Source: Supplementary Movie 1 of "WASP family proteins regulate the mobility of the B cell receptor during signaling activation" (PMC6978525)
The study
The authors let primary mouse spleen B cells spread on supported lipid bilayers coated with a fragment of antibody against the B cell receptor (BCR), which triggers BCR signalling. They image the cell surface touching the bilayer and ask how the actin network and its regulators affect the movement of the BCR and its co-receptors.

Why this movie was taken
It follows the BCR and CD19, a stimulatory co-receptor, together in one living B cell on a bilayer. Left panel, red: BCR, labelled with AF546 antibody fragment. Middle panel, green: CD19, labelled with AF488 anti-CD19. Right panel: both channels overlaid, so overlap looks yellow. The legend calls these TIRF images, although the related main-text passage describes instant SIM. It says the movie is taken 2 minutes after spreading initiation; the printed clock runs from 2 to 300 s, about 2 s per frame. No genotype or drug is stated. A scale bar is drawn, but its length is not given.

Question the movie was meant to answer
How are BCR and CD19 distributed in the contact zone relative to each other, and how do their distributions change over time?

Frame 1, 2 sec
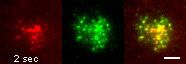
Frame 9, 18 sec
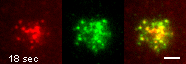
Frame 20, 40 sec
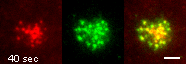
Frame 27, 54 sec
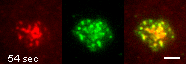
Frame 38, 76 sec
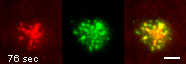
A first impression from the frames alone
CD19 inverts from centre-enriched to centre-depleted while BCR builds a dense core. Seen: at the start CD19 is densest where BCR is densest. By about 202-222 s BCR is a compact mass and CD19 forms a ring around and over its outer edge, and this lasts to 300 s. The notes' centre-to-rim CD19 ratio falls gradually from about 1.5 to about 0.7. Uniform bleaching cannot change that ratio. Established: CD19 amplifies BCR signalling, so a co-receptor is expected to stay with activated receptor. Inference: mature BCR aggregates may lose co-receptor, which would limit amplification in the core and keep it at the edge. Weak points: one cell, an antibody label on CD19, and near-saturated BCR.

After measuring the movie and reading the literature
CD19 signal becomes a ring around BCR core
In the one B cell filmed, the label on the helper receptor CD19 goes from brightest in the middle of the contact to a ring while the antigen receptor packs into the middle, but the movie cannot say whether CD19 itself leaves or only its label fades there.

When a B cell meets antigen on a membrane it spreads, then contracts, gathering its receptors inward. In the one cell filmed, the co-receptor CD19 does not end up distributed like the BCR.

The tests that would settle the cause cannot be run here: no membrane or IRM channel, no swapped label, no bleaching control, no second CD19 movie. And one measurement goes against a core-specific loss: CD19 per BCR falls about threefold in core and rim alike, with a double ratio of 0.53 early and 0.46 late. The centre was CD19-poor relative to BCR from the start. Late core BCR is clipped in 72% of pixels, so its true ratio could be lower.

What is seen is solid for this cell. CD19 starts about 1.5 times brighter in the core than the rim, drops below it for good near 144 s and settles near 0.7; late on, the rim is brighter in 8 of 8 octants. Seven of nine masks and both intensity caps agree. In a fixed central disc CD19 halves while BCR doubles.

Two tests favour an effect of position or cluster age. At equal BCR brightness, centre pixels carry less CD19 than rim pixels, in 9 of 9 time windows, more so after about 80 s. And following 18 clusters found by their BCR, 8 of 9 inner ones lose CD19 signal, by medians of 4-6e-3/s, while 6 of 9 outer ones lose it more slowly. The radius trend is not significant (p = 0.07), so this is suggestive only.

Bleaching is the hardest rival. Total CD19 signal drops to a third, and outer clusters fade too, including 3 of 4 early green-detected ones. Old central label bleaching while fresh label enters a compacting edge would make a ring; the first reader's point excludes only uniform bleaching. Against it, total signal does not fall for 50 s. I put genuine CD19 loss at about 40%, bleaching at 30%, height or uptake at 15%. Whether the ring limits signalling is untested.

The paper says the receptors colocalize and move inward together. Its supplementary kymograph shows inner tracks turning orange-red while outer ones stay yellow, unremarked; its closing cartoon draws no ring. Nearest opened is PMC10715734, where contraction densifies BCR clusters and lowers Syk and SHIP-1 in them. CD19 recruitment is already described as transient, whereas phosphorylated CD19 staying in BCR clusters leans the other way. What is left as new is a CD19 time course in one cell.

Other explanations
1. Bleaching plus replenishment and compaction, about 30%. For: total green falls to 0.34; 14 of 18 green-detected and 14 of 18 BCR-detected clusters fade, outer ones included; a shrinking rim gains label by compaction. Long-resident central label bleaching while fresh label enters at the edge makes a ring; 'uniform bleaching cannot change the ratio' does not exclude this. Against: total green is flat or rising for the first 50 s, although arriving CD19 could mask bleaching.
2. Height or uptake, about 15%: the central membrane lifts, or CD19 is internalised, while bilayer-plane BCR label stays bright. For: a sparse-actin centre in Lifeact cells (by eye). Untestable: no membrane channel.
3. AF488-to-AF546 energy transfer or antibody crowding, about 10%. For: late CD19 stops rising in the reddest pixels (quintiles 47, 73, 109, 97, 101). Against: centre dimmer at matched BCR, and CD19 still rises with BCR (slope 0.39-0.74).
4. Clipping, codec or segmentation, about 5%: the inversion survives caps and 7 of 9 masks, but late BCR ratios are affected by saturation.

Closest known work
Nearest opened: PMC10715734 (overlapping authors, eLife 2023). Same: mbFab bilayers, and contraction raises BCR cluster density while Syk, SHIP-1 and phospho-forms per cluster fall. Differs: fixed-cell cytoplasmic proteins; in the CD19 search CD19 appears only as Cre driver. Left as new: a live, radial CD19 time course in one cell.
PMC6591008 (opened): much pCD19 lies in BCR-antigen clusters at all time points in control cells. Fixed cells, pCD19 only; leans against expulsion.
PMC13581894 (opened): states CD19 is transiently recruited into BCR-antigen microclusters, citing an earlier study (Depoil 2008 from memory; not opened). Its own work shows no planar-contact ring in the passages read.
PMC6077251 (opened): WIP-actin binding alters CD19 diffusion; no ring in passages read.
PMC12936205 (opened): no match for CD19.
PMC6978525: source.

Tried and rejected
Moving-mask artefact: a fixed central disc still loses CD19. Segmentation: 2 of 9 masks do not invert at the end. Green saturation: caps keep inversion. Misregistration, repeated frames: none. Core-specific fall in CD19:BCR: not supported, 0.53->0.46. Significant link of cluster fading to radius in BCR-detected tracks: not reached (p 0.07, 0.22); green-detected tracks reach p 0.04 for all and 0.08 after 60 s. My earlier argument that early outer clusters do not fade: withdrawn, since 3 of 4 green-detected outer ones do. Density alone: centre is dimmer at matched BCR. Overlay red as unsaturated BCR: it is scaled 1.18x and clips sooner. Ten literature searches found no radial CD19 depletion; key papers may lie outside the open collection.

